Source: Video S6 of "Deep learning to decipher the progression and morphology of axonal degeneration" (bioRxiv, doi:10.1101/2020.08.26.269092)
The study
The authors grow primary cortical neurons from E14 CD1 mouse embryos in a microfluidic device whose microgrooves separate axons from cell bodies. They expose the axons to hemin, a hemolysis product used to model hemorrhagic stroke in vitro, and measure axon morphology with a neural network (EntireAxon).

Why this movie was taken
It is one of a set of close-up examples used to describe how the shape of individual axons changes under hemin. Axons received 200 µM hemin. Left: label-free phase contrast. Right: the network's segmentation of the same field, with background black, axon dark grey, axonal swelling intermediate grey and axonal fragment light grey; these are computed classes, not stains, and can be wrong. Frames are 30 min apart; the printed clock runs from 2.0 to 24.0 h (recording began about 1 h after treatment; the clock's zero is not stated). Scale bar 20 µm. The frames do not mark which end leads to the cell body.

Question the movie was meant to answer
How, where and when does the morphology of this axon change during hemin exposure, if at all?

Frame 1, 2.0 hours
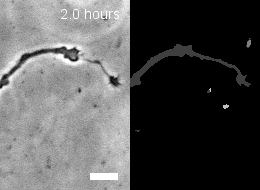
The subject is a cortical axon isolated from its cell body by microgrooves, so hemin acts on the axon itself. Normally, microtubules and neurofilaments hold such a process in a smooth cable, motors carry mitochondria and vesicles along it, and ATP-driven pumps keep ions and water in balance. Hemin, an iron-bearing porphyrin released when hemoglobin breaks down, is known from other work to promote oxidative damage. If transport, the cytoskeleton or ion balance fails, the axon could swell, thin, retract or break up, and the movie tests which of these occurs, where and when.

At 2.0 h the axon is still continuous, but its calibre is uneven. A thick stretch, perhaps several axons bundled together, ends in a lumpy enlargement, and a much finer process continues to a dark, spiky body. That body resembles a growth cone with short filopodia, which would make it the distal tip, though the orientation is unmarked. The network calls the whole length axon, including the enlargement, which could be a varicosity, a branch point or an early swelling. Without a pre-treatment frame, I cannot attribute this unevenness to hemin. The few fragment-class specks lie off the axon and are probably debris, so they are not evidence that it has broken.

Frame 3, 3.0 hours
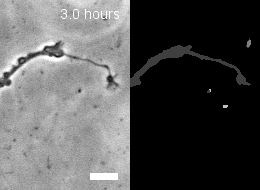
The thick part of the axon is pulling back and becoming beaded, while the fine process beyond it stays intact. The enlargement moves roughly 10 µm back along the thick stretch within an hour, exposing more fine process behind it. That makes a fixed varicosity or branch point unlikely. It is now fan-shaped with a spiky projection, so it may be the growth cone of one or more axons retreating along a thinner neighbour. Alternatively, the cytoplasm of a single axon may be drawing back and leaving a thread.

By 3.0 h, small round bulges line the previously smoother thick stretch. Local membrane blebbing, ion and water entry, or stalled cargo could each produce them, as could slack membrane from the shortening. The network still calls everything axon, so it does not register them as swellings.

The terminal body changes shape and spreads fine protrusions with little net displacement, suggesting its actin is still dynamic. The axon has not visibly broken.

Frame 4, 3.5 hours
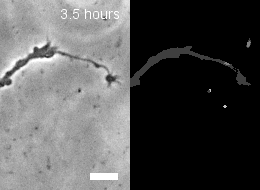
The thick stretch keeps shortening at about the same pace: its fan-shaped end draws back another 5 µm or so in half an hour while the fine process stays continuous. Steady retreat with spikes still at the front fits active actomyosin retraction or loss of adhesion better than sudden collapse.

The smaller round bulges along the thick stretch have flattened by 3.5 h, which fits transient blebs or slack membrane. The largest one, roughly midway along, has not gone: it has only lengthened into an oval in nearly the same place, and the bulge near the field's edge also remains. Two kinds of bulge may therefore coexist, brief membrane blebs and a more lasting local swelling or cargo deposit.

The fine process now carries a small bead near the terminal body, and its sharp bend has relaxed into a curve. An attachment there may have released, with the thickening at the bend sliding back, or cargo may have gathered locally. The terminal body has drawn in its thin veil and become more compact, probably remodelling its actin. The network marks this bead as swelling and leaves small gaps beyond it, but phase contrast shows an unbroken process.

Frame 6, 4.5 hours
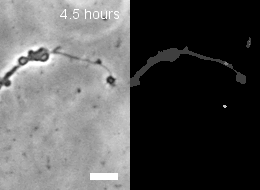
The axon is shifting from retraction to swelling. Its thick end has drawn back only about 5 µm in this hour, roughly half the earlier pace, while losing its spikes and rounding into a lobed mass with a pale-centred bulge. The oval bulge midway along the thick stretch has rounded into a distinct swelling, so it outlasts its smaller neighbours. Water entry after ion pumps fail, or detachment of membrane from a weakened cytoskeleton, could explain both. Their pale centres do not decide this, because phase contrast can show a pale centre in thick, dense cytoplasm as well as in a fluid-filled compartment.

The retreating end leaves a small forked stub, probably still-adherent filopodia, joined to it by a barely visible link that may be very thin or already broken. The fine process has thinned, with material gathering into a compact bead. The terminal body still extended at 4.0 h, then rounded up and lost most of its protrusions by 4.5 h; this may be a collapse of its actin or only a pause in protrusion. The network labels the bead as swelling but still calls the larger swellings on the thick part axon.

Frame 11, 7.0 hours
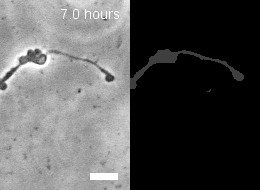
The axon's retreat has nearly stalled, leaving persistent swelling. Its thick end draws back only about 2 µm in 2.5 hours, perhaps because contractile force is failing or the compacted cytoplasm resists further shortening. By 5.0 h the lobed mass abuts the round swelling behind it, and together they become a cluster of distinct round bulges. Their persistence fits membrane detached from a weakened cytoskeleton, or lost volume control, better than brief blebbing.

The fine process is still remodelling. By 5.0 h it thickens, loses its forked stub and visibly meets the mass, so the doubtful link at 4.5 h was probably intact; at 7.0 h the junction is again hard to see. Its bead spreads into a spindle and flattens, then a thick neck appears beside the terminal body, suggesting that membrane or cytoplasm can still redistribute, though transport is not shown directly.

The terminal body protrudes again at 5.0–5.5 h before rounding up, so its loss of protrusions at 4.5 h was reversible and its actin had not yet failed. The network calls the bead swelling only through 5.0 h and still labels the swellings at the thick end as axon. No clear fragmentation has occurred.

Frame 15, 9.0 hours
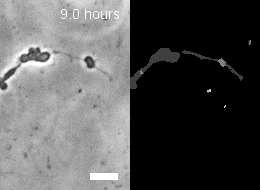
The axon's terminal body now lets go and retracts, so retreat is no longer confined to the thick end. From 7.0 to 8.5 h it barely moves but merges with the thick neck beside it into a teardrop, without clearly gaining area, while the fine process thins and fades. Cytoplasm and membrane are probably leaving the process, though whether they collect in the terminal body, in the thick end or are lost is unclear. The body then draws back about 14 µm within half an hour, ending at 9.0 h as a compact oval. A thread still reaches its former site, probably membrane or a retraction fibre held by remaining adhesions. After the slow build-up, this quick shift fits adhesions giving way under tension. My suggestion that contractile force was failing therefore cannot apply to the whole axon, unless stored elastic tension alone drove the move.

The thick end has stopped retreating and its bulges persist; behind it, the thick stretch thins to a neck beside a spindle-shaped swelling. The network now marks swelling on the oval and on a small part of that spindle. The oval is the relocated terminal body rather than a new local swelling. The faint threads leave a break unproven.

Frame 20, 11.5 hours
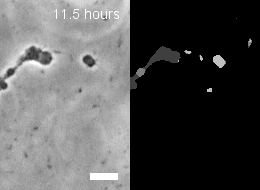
The axon now breaks: its fine process fails and leaves the former terminal body isolated. The oval moves 3–4 µm outward by 9.5 h, probably pulled by its outer thread, and the fine process still spans the gap at 10.0 h. By 10.5 h the outer thread has almost vanished, the oval has moved back the same distance, and the process is missing between the oval and a small side spur. That inward move fits release of the outer thread. It does not show that the inner process snapped under tension, which would let the oval move outward; the surviving stump ends at the spur, which has kept its place, so it has not visibly recoiled. Mechanical failure and proteolysis of the cytoskeleton both remain possible. By 11.5 h only short remnants lie between the thick end and the rounded oval, supporting the network's switch from swelling to fragment.

The thick end stays put, but between 10.5 and 11.5 h its outermost bulge loses its pale centre, becomes granular and bulges about 2 µm farther outward. Nearby structures keep their contrast, so a focus change is unlikely. Dense cytoplasm being diluted by entering water, or leaking through a damaged membrane, would fit. Behind it, the spindle contracts into a round bead between thin necks, now labelled swelling, so beading continues in the surviving segment without a visible break there.

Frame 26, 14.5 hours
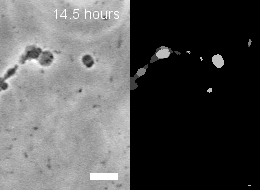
The axon breaks a second time, now in the thick stretch that had survived the first break. For about 2.5 hours its thin neck still joins the lobed end to the bead behind, fading toward the end of that time. Then, between 14.0 and 14.5 h, a gap of about 4 µm opens and the bead becomes a tapered spindle. The two sides barely recoil, so little tension was probably stored there. Local cytoskeletal failure, perhaps by calcium-activated proteases, fits better than being pulled apart, but the movie cannot show this.

Before that break, the outermost bulge becomes rounder, slightly larger and paler, continuing the change under way at 11.5 h. Its halo weakens while the lobed mass beside it keeps its own, so this bulge alone is losing density. Water entry diluting its contents, or leakage through a damaged membrane, could explain that. The network drops this bulge as background although it is still there, while relabelling the lobed mass from axon to swelling to fragment. That last label agrees with the new gap. The isolated oval stays nearly put, as expected without a tether.

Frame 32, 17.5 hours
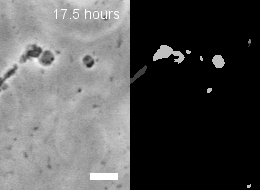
The broken axon pieces are now decaying in place rather than moving. The gap that opened at 14.5 h does not heal; it widens only slightly, from about 4 to 6 µm, mostly as the stub on the lobed mass fades, with no sudden recoil. That supports little stored tension there.

Two compartments lose density abruptly, one after the other. The isolated oval pales between 15.5 and 16.0 h, leaving a dark clump on one side. Then the dark round bulge beside the segment behind the gap, at the field's edge, pales between 16.0 and 16.5 h and leaves only faint granular remnants. Both halos weaken at the same steps while other structures keep their contrast, so focus is an unlikely cause. Membrane rupture would fit this speed better than slow resorption, though faster leakage or partial detachment is possible. In injured sympathetic axons, swellings do rupture and release their contents [PMC7508847].

The neighbouring spindle evens out into a narrow, granular rod, so the network's return from swelling to axon reflects shape, not recovery. The lobed mass grows coarser, probably as its cytoplasm condenses unevenly. The outermost bulge persists; its growing crescent of fragment label is the network partly recovering an object it had missed.

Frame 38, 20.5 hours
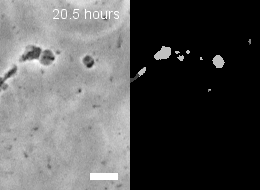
The axon fragments have reached a slow, nearly static stage of decay: over three hours none shifts noticeably, and the gap in the thick stretch grows only by about 1 µm as its frayed ends fade, as expected of pieces that have lost both tension and active motility.

What still changes is internal. The outermost bulge keeps its outline, but its scattered granules give way to a dark bar across a paler interior, first evident at 19.5 h. The bar is weaker at 20.0 h and clear again at 20.5 h, so its contents may be shifting or clumping as proteins and organelle remnants aggregate, or its membrane may be folding; a small focus change could add to this. The lobed mass becomes slightly more compact and less knobbly, with a paler upper margin, while the isolated oval hardly changes.

Behind the gap, the rod thins modestly toward the field's edge, leaving a thicker tip. The network calls that tip fragment from 19.5 h, but phase contrast shows no new break. The paled bulge's remnants also remain, so debris is not being cleared quickly.

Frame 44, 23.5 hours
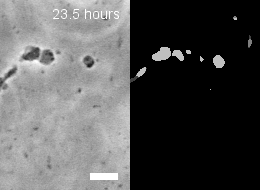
The axon remnants have reached an almost stable endpoint: no piece moves, the gap in the thick stretch stays open, and the rod behind it and the isolated oval hardly change. Nothing reconnects or regrows, which fits fragments without working motility or repair, though the movie cannot test their viability directly.

Slow internal change continues in the outermost bulge. Its dark bar persists for much of the interval but no longer stands out by 23.5 h, when the interior is more evenly mottled without a clear change in overall density. The bar was therefore not a lasting clump; contents shifting within a weakened membrane, or a fold relaxing, fits better, and a small focus change remains possible. The lobed mass becomes smoother and its upper margin stays pale, probably as its contents settle or leak.

The network joins its scattered patches on the outermost bulge from 21.5 h, but this is improved detection of an old fragment, not new breakage.

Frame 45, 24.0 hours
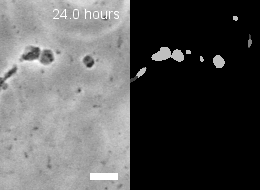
The axon remnants do not visibly change in this last half hour: the lobed mass, outermost bulge, isolated oval and rod keep their places and outlines, and the gap stays open. The network now labels the whole outermost bulge as fragment and joins it to the lobed mass, but phase contrast shows the same two touching bodies, so it has caught up with an old object rather than recorded new breakage or fusion.

Over the movie, this axon first retracted, then swelled in places while still continuous. Its terminal body let go by 9.0 h, the fine process parted by 10.5 h and the thick stretch by 14.5 h, neither break showing clear recoil of its stumps. The pieces then decayed in place, losing density one at a time. That order suggests adhesion and volume control failed before continuity was lost, probably through oxidative and cytoskeletal damage. In the same study's vehicle-treated recording, axons also carry round swellings but keep extending, and the network marks no fragments in the frames sampled. Swelling alone is therefore weak evidence of damage, while net retreat and breakage do set this axon apart; one axon and one control field still cannot prove that hemin caused each step.

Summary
A cortical axon depends on its cytoskeleton for shape, adhesions to hold it under tension, and ion pumps to control its volume. This axon lost these supports in stages. From 2.0 to 4.5 h its thick end drew back about 20 µm, exposing a fine process that stayed continuous through most of that time. The smaller early bulges flattened, but a larger one lasted, and from 4.5 h rounded swellings persisted as retreat slowed. The terminal body kept protruding until about 5.5 h, merged with its neck into a teardrop, then retracted about 14 µm between 8.5 and 9.0 h, probably as adhesions gave way. The fine process parted by 10.5 h, isolating that body. The thick stretch narrowed between beads and broke between 14.0 and 14.5 h with little recoil. Compartments lost density one at a time: the outermost bulge from 10.5–11.5 h, the isolated oval at 15.5–16.0 h and a side bulge at 16.0–16.5 h. After that the pieces stayed put and little changed by 24.0 h. Oxidative, cytoskeletal and ionic failure is a plausible cause, but none was measured.

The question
The movie answers how, where and when clearly for this axon, but not why. Its thick end retracts first (2.0–4.5 h), swellings form there and farther back (3.0–11.5 h), the terminal body retracts (8.5–9.0 h), and breaks follow in the fine process (by 10.5 h) and the thick stretch (14.0–14.5 h). The 4.5, 11.5 and 17.5 h frames show swelling, the first break's outcome and the second gap. Phase contrast gives the firmer timing: the network marks a small bead on the fine process early, but misses the larger swellings at the thick end and, temporarily, the outermost bulge. In the study's vehicle recording axons also carry swellings, but they extend and do not fragment, so retreat and breakage are the stronger signs of damage. Without a pre-treatment frame of this axon, hemin's role in each step remains unproven, as do axon number and orientation.

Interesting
1. Retraction precedes lasting swelling at the thick end. Hemin might disturb adhesion or actomyosin before volume control. The order is clear here; the cause is a guess. In sensory axons deprived of growth factor, growth cones also collapse early, and that step can be separated from later fragmentation [PMC5812996]. Blebbistatin or ROCK inhibition, with vehicle controls, would test whether contraction drives retreat and later swelling.

2. Neither break looks like a strand snapping under tension. At the first, the isolated body moves inward, which fits release of its outer thread, and the remaining stump ends at a side spur that has not moved; at the second, a beaded neck fades and parts with almost no recoil. Local cytoskeletal breakdown could explain both. I am fairly sure of the movements, less of the mechanism, because frames are 30 min apart. Laser cutting could measure tension; calcium imaging and calpain inhibition could test proteolysis.

3. Swellings lose density separately and have different fates: the outermost bulge expands and pales over an hour or more yet persists to 24.0 h, while the isolated oval and the side bulge pale within single half-hour steps. One membrane may have leaked slowly and the others ruptured. I am sure of the timing, less of rupture. In injured sympathetic axons, swellings rupture and release material before general breakdown [PMC7508847]; here two of the three losses follow the breaks. Membrane dye, cytosolic GFP and propidium iodide or dextran entry, imaged every minute, could distinguish these.

